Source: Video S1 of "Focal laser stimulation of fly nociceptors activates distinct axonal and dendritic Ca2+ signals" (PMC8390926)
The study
The authors use a focused 405-nm laser as a local noxious stimulus on living, unanaesthetised Drosophila larvae, 68–72 h after egg laying, held in a PDMS device. They study class IV dendritic arborization neurons, highly branched pain-sensing cells that lie under the cuticle.

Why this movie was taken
It is part of the basic test of the laser as a stimulus. Class IV neurons express the calcium sensor GCaMP6f (green, brighter when calcium rises), driven by ppk-Gal4. Several neurons, with cell bodies and dendrites, share a single field filmed by spinning-disk confocal, generally at 8–10 Hz. The text describes a 0.1 s pulse at 80% power. The printed clock runs from -12 to 25 s; zero is presumably the pulse. The white dot in the first frame probably marks the laser target, but the paper does not say so. Scale bar 50 µm.

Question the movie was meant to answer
What, if anything, changes in the larva's tissue position and in the neurons' calcium signal across the recording, and when and where?

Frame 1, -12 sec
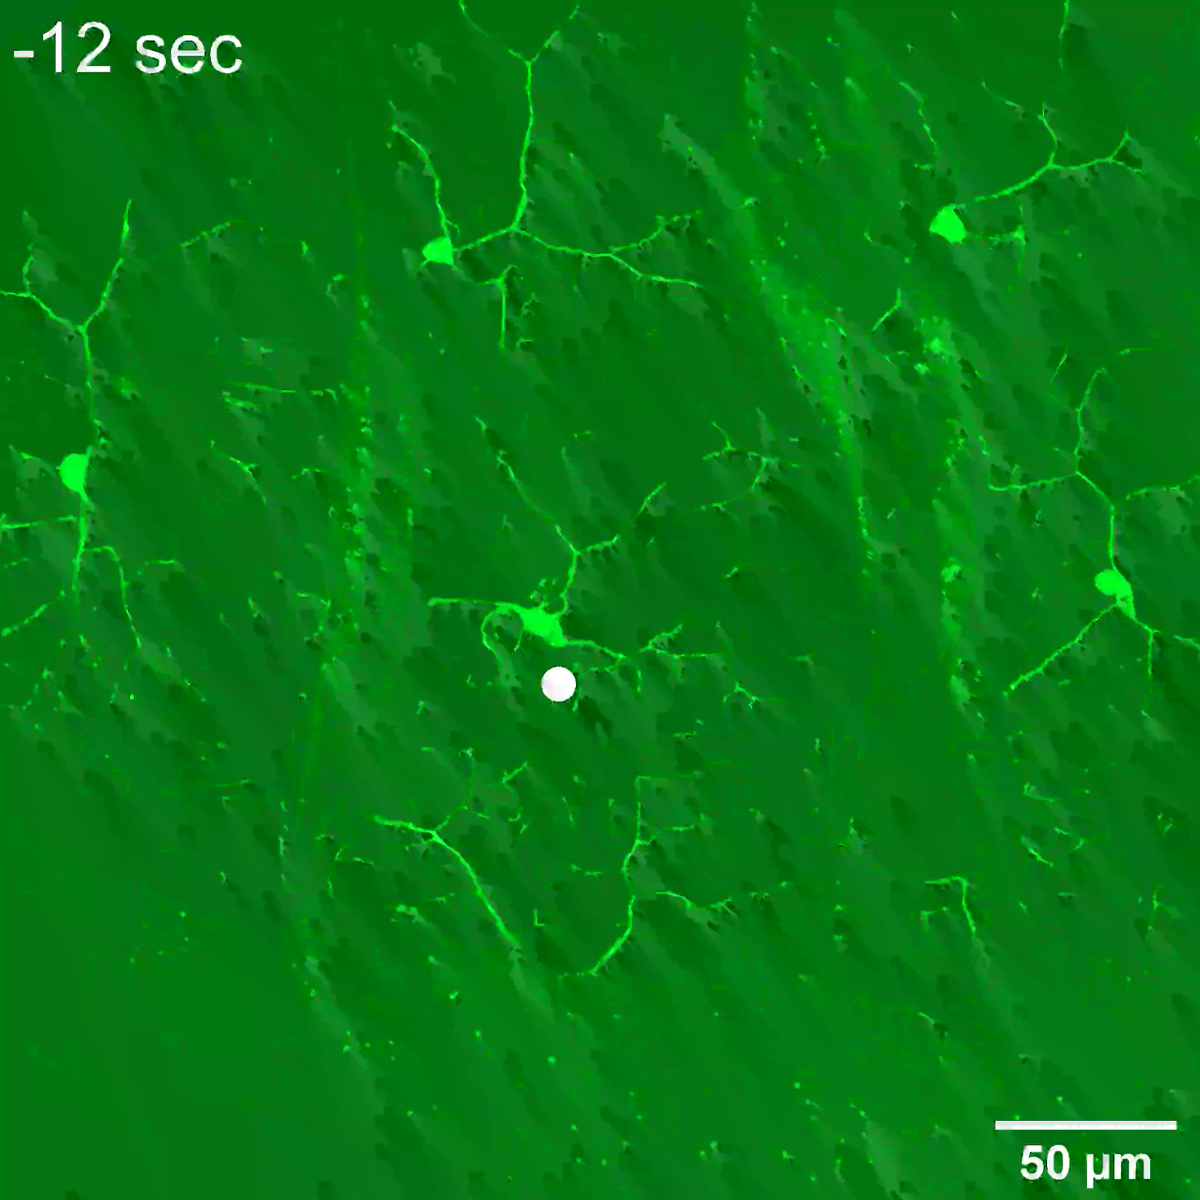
Class IV da neurons tile the larval body wall, each spreading a flat, branched arbor between the epidermis and its overlying cuticle on one side and muscle on the other. In earlier work, harsh touch, heat or short-wavelength light opened cation channels in these dendrites; noxious heat from a laser also evoked a dendritic calcium rise that needed L-type voltage-gated channels (PMC4786431). Axons carry spikes to the ventral nerve cord, where circuits trigger rolling or escape crawling. GCaMP6f reports the calcium step; the larva's own muscles report the motor output by shifting the tissue.

Five cell bodies are in view, each giving off a few main dendrites, and further branches come from neurons whose somata are not visible. The arbors look broken, but this frame is heavily compressed, so missing branches are not evidence of severing or of where an arbor ends. The presumed target lies about 15 µm from the central soma, close to its proximal dendrites, so the experiment can ask whether a local insult excites that cell alone or its neighbours too.

Twelve seconds before the presumed pulse, the central neuron does not stand out from the others. The brighter somata probably reflect their thickness and sensor content. This is a reference state; one frame cannot show that the cells are silent or the larva still.

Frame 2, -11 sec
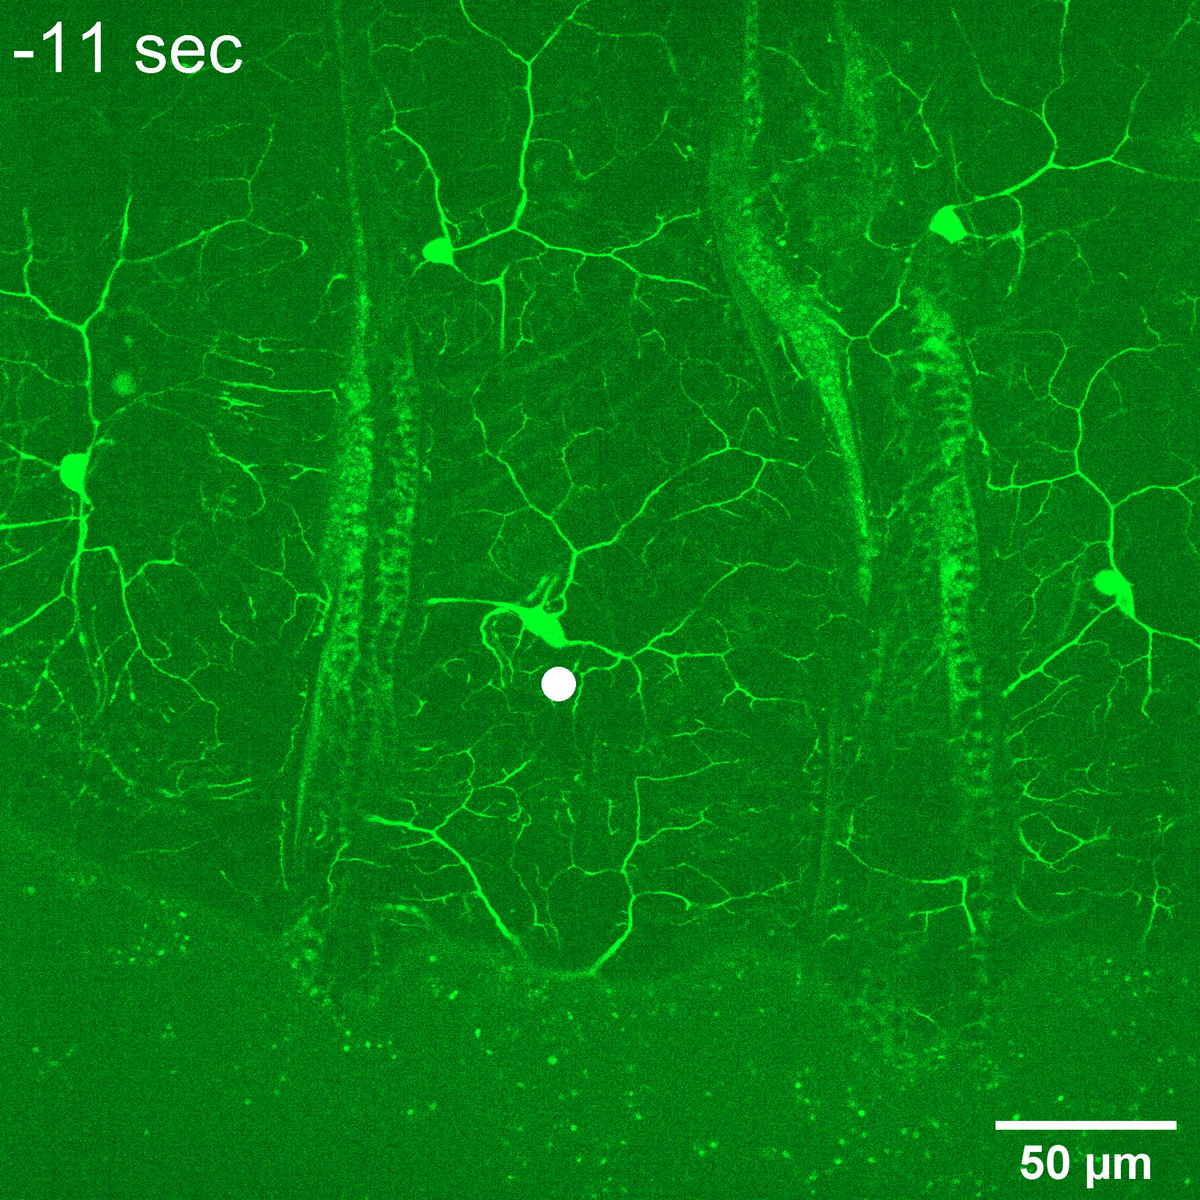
The larva is holding still and its class IV neurons show no detectable calcium response. All five somata and their main branch points keep their positions, but this frame follows the first by only about an eighth of a second, so it says little yet about slower body-wall movement.

The fine dendrites that seem to appear are not a calcium rise. They sharpen in every neuron at once, along with non-neuronal bands, as the first frame's heavy compression clears.

The resting arbors now show their real reach: higher-order branches fill much of the territory between somata, as expected of cells that tile the skin to detect local harm. The textured bands between columns of neurons are probably folded, autofluorescent cuticle near segment borders, though muscle is possible. This frame makes the better pre-stimulus baseline, but the somata look close to display saturation, so a modest calcium rise may show more readily in dendrites.

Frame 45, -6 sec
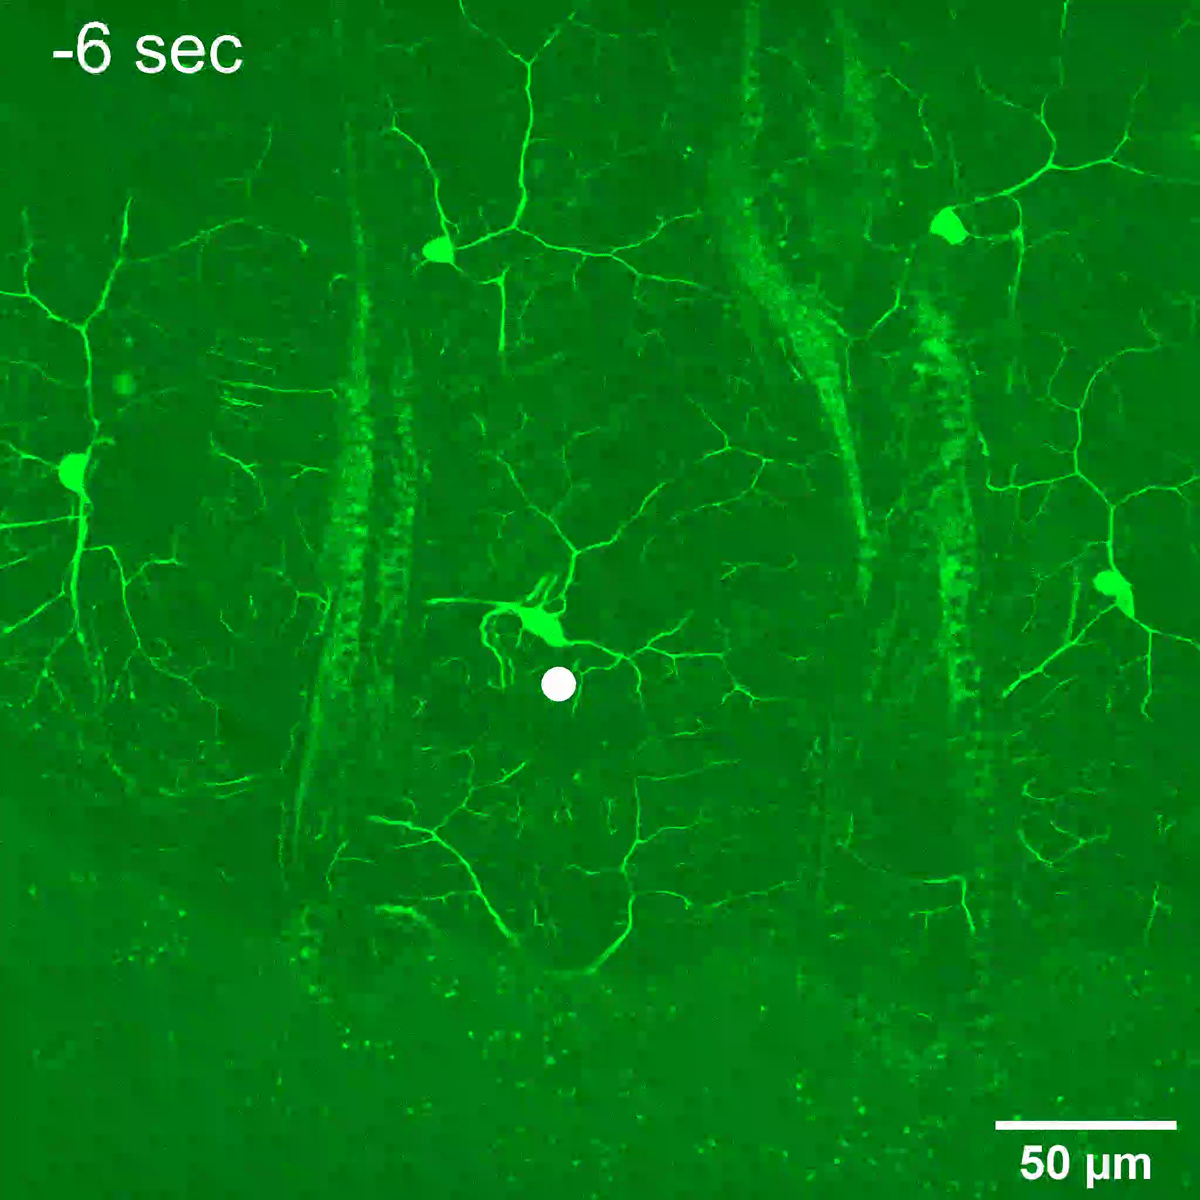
The larva stays quiet for another five seconds, and none of its class IV neurons shows a detectable calcium rise. All five somata and the main dendritic forks hold their places. Freely crawling larvae typically pass a contraction wave along the body about once a second, so body-wall muscle is making no visible locomotor wave here, probably because the device restrains the animal. The imaging light has not evoked a visible neuronal or motor response so far, which makes it easier to attribute a later response to the pulse.

The thinnest dendrites fade in every neuron, but the arbors are not retracting or losing calcium together: texture in the non-neuronal bands blurs too, as expected from video compression, while the thick branches persist. Some bleaching is possible. This qualifies my earlier advice: the main dendrites, not the finest branches, are the safer place to look for a modest calcium rise.

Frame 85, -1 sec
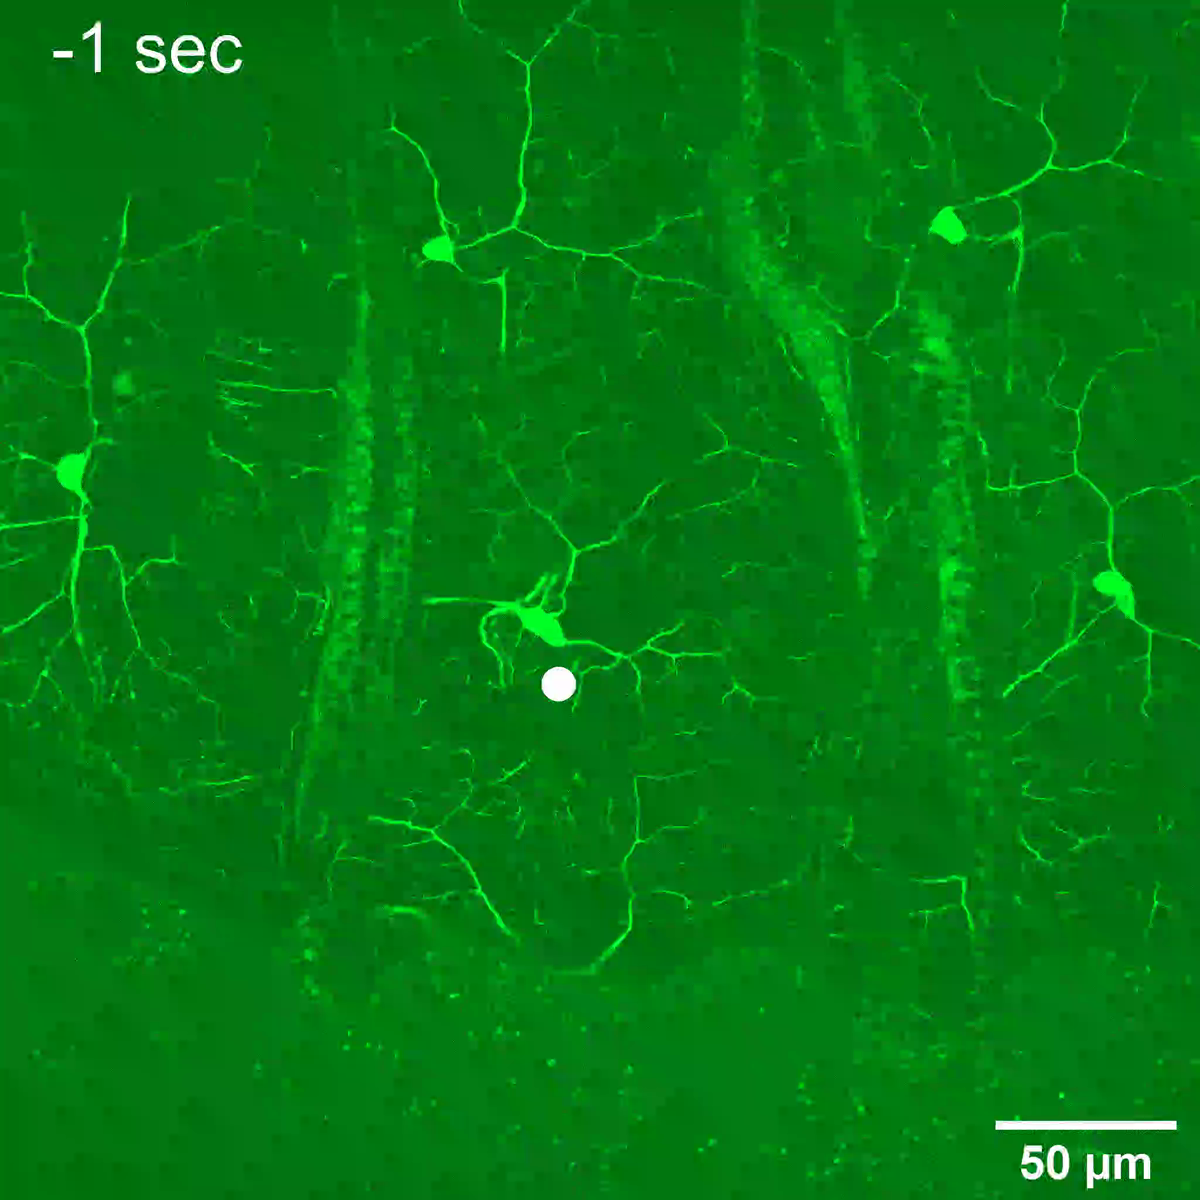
The larva and its class IV neurons stay at rest up to about a second before the presumed pulse. No soma or main dendrite brightens, including those of the central neuron beside the target, and the dendritic forks hold position to within about a micrometre, so no sizeable body-wall contraction crosses this patch. The finest branches and the non-neuronal bands soften together again, which fits compression or slight focus drift better than a change in neuronal calcium.

A flat GCaMP6f signal need not mean electrical silence. In dissected larvae, class IV neurons fire sparse spontaneous spikes, while large dendritic calcium rises accompany strong noxious input. Any sparse firing here is probably too weak to lift the sensor visibly, especially in near-saturated somata. The baseline now covers roughly eleven seconds without visible spontaneous calcium waves or movement, so a large change soon after zero would be hard to dismiss as background activity.

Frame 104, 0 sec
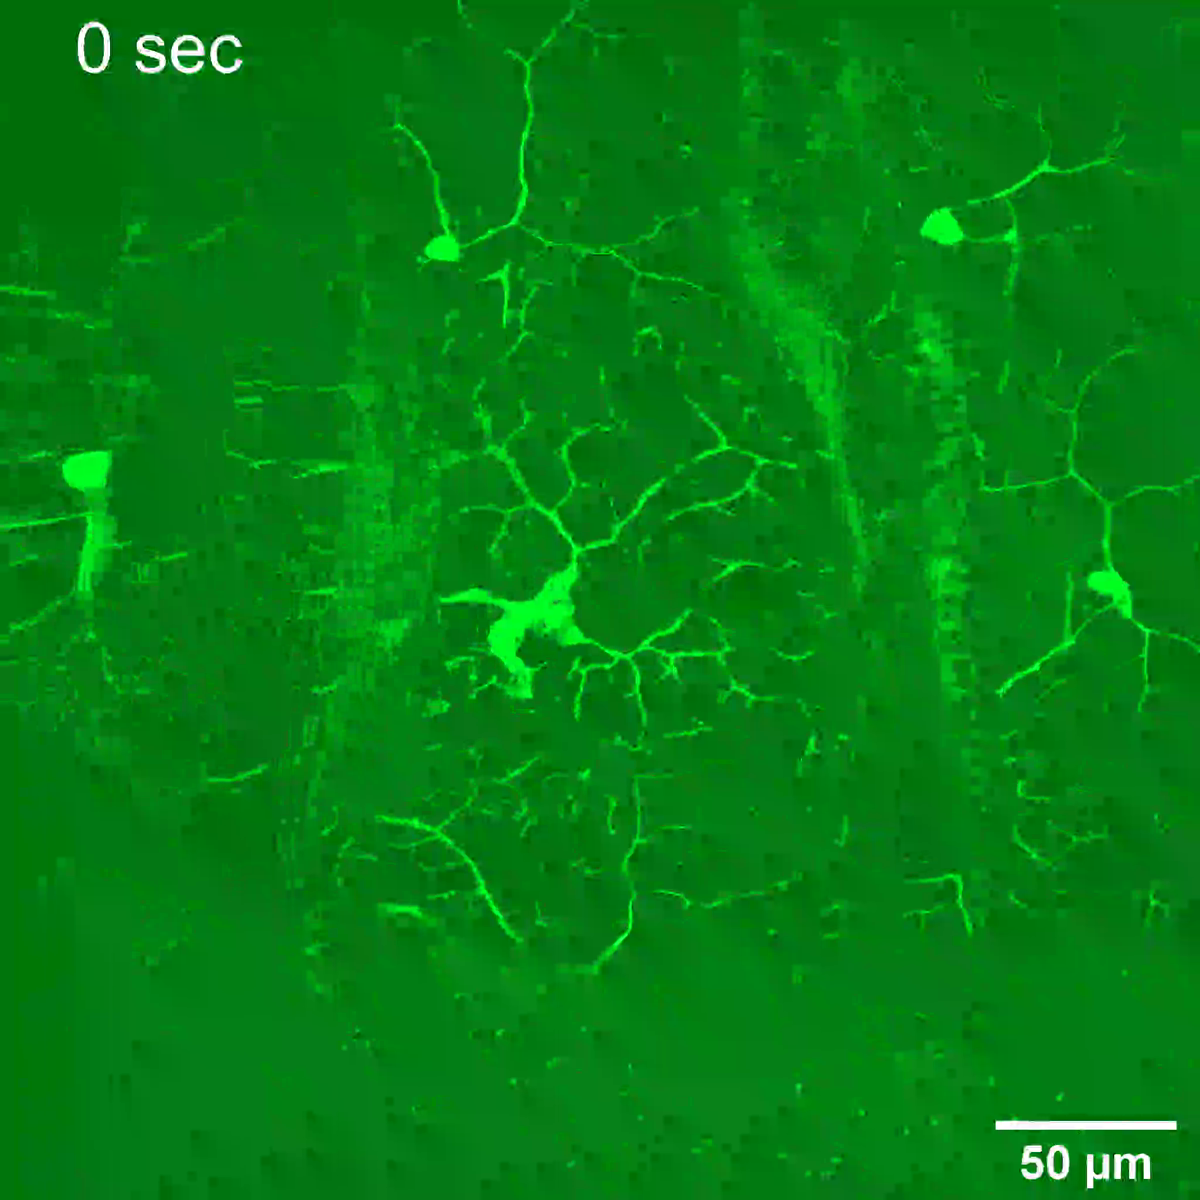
The laser pulse arrives within the clock's zero second, and the class IV neuron beside it responds before the body moves. A one-frame flash over the whole field marks the pulse, and the target mark disappears right after it. By the next frame, about an eighth of a second later, the central neuron's dendrites are already about 1.5 to 2 times brighter over much of the visible arbor. The neighbours do not brighten and every soma holds its place, so this is a calcium rise in one cell rather than afterglow from the flash. Two frames later GCaMP6f fills the soma and proximal dendrites (display saturation and blur, not swelling, merge them) and lights branches 60–70 µm away. Calcium diffusion could not cover that so fast. Depolarisation probably spread through the dendrites and opened voltage-gated calcium channels, as in laser-heated class IV neurons (PMC4786431), though membrane damage may add calcium near the spot.

The body wall first moves visibly only now, about three eighths of a second after the flash and two frames after calcium has risen. Tissue on both sides closes in on the central neuron, by about 4 µm on the adjoining-column side and 1–2 µm on the other, and the faster flank smears. Muscle shortening at the start of a nocifensive response is the likely cause. The order fits nociceptor-driven movement, but a delayed direct effect of the laser on muscle or skin is not excluded by timing alone.

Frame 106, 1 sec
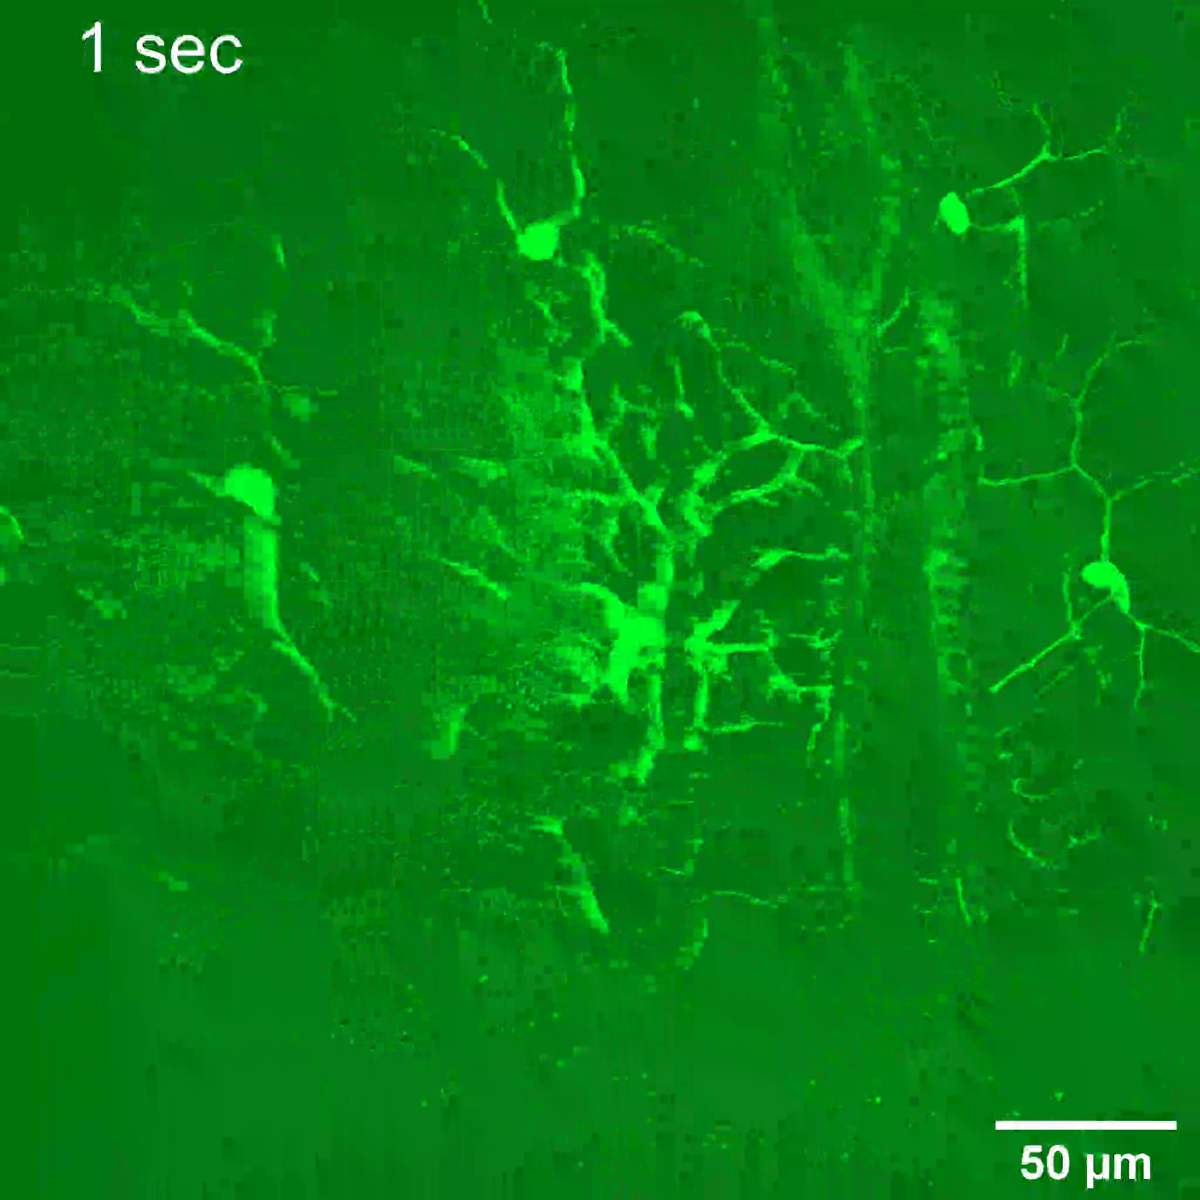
The larva is now contracting strongly, shortening the stimulated segment and dragging the adjacent one along. The central neuron's main branch point moves about 25 µm toward the nearer segment border, the neuron in the adjoining column follows by about 50 µm, and the two neurons beyond that border shift by only a few micrometres. Tissue between the branch point and the border shortens by roughly a quarter, so its dendrites crowd and bend. Such uneven compression rules out simple drift and favours longitudinal muscle shortening, probably nociceptor-driven escape. Nearly all of it happens in about a quarter of a second; the somata smear most midway.

Calcium had already spread through the central arbor before any displacement, so the contraction cannot be what raised it, although bending and crowding may add to the brightness seen now. Its arbor stays bright. The nearly still neighbours past the border show no rise; smear and focus changes obscure those in the moving tissue.

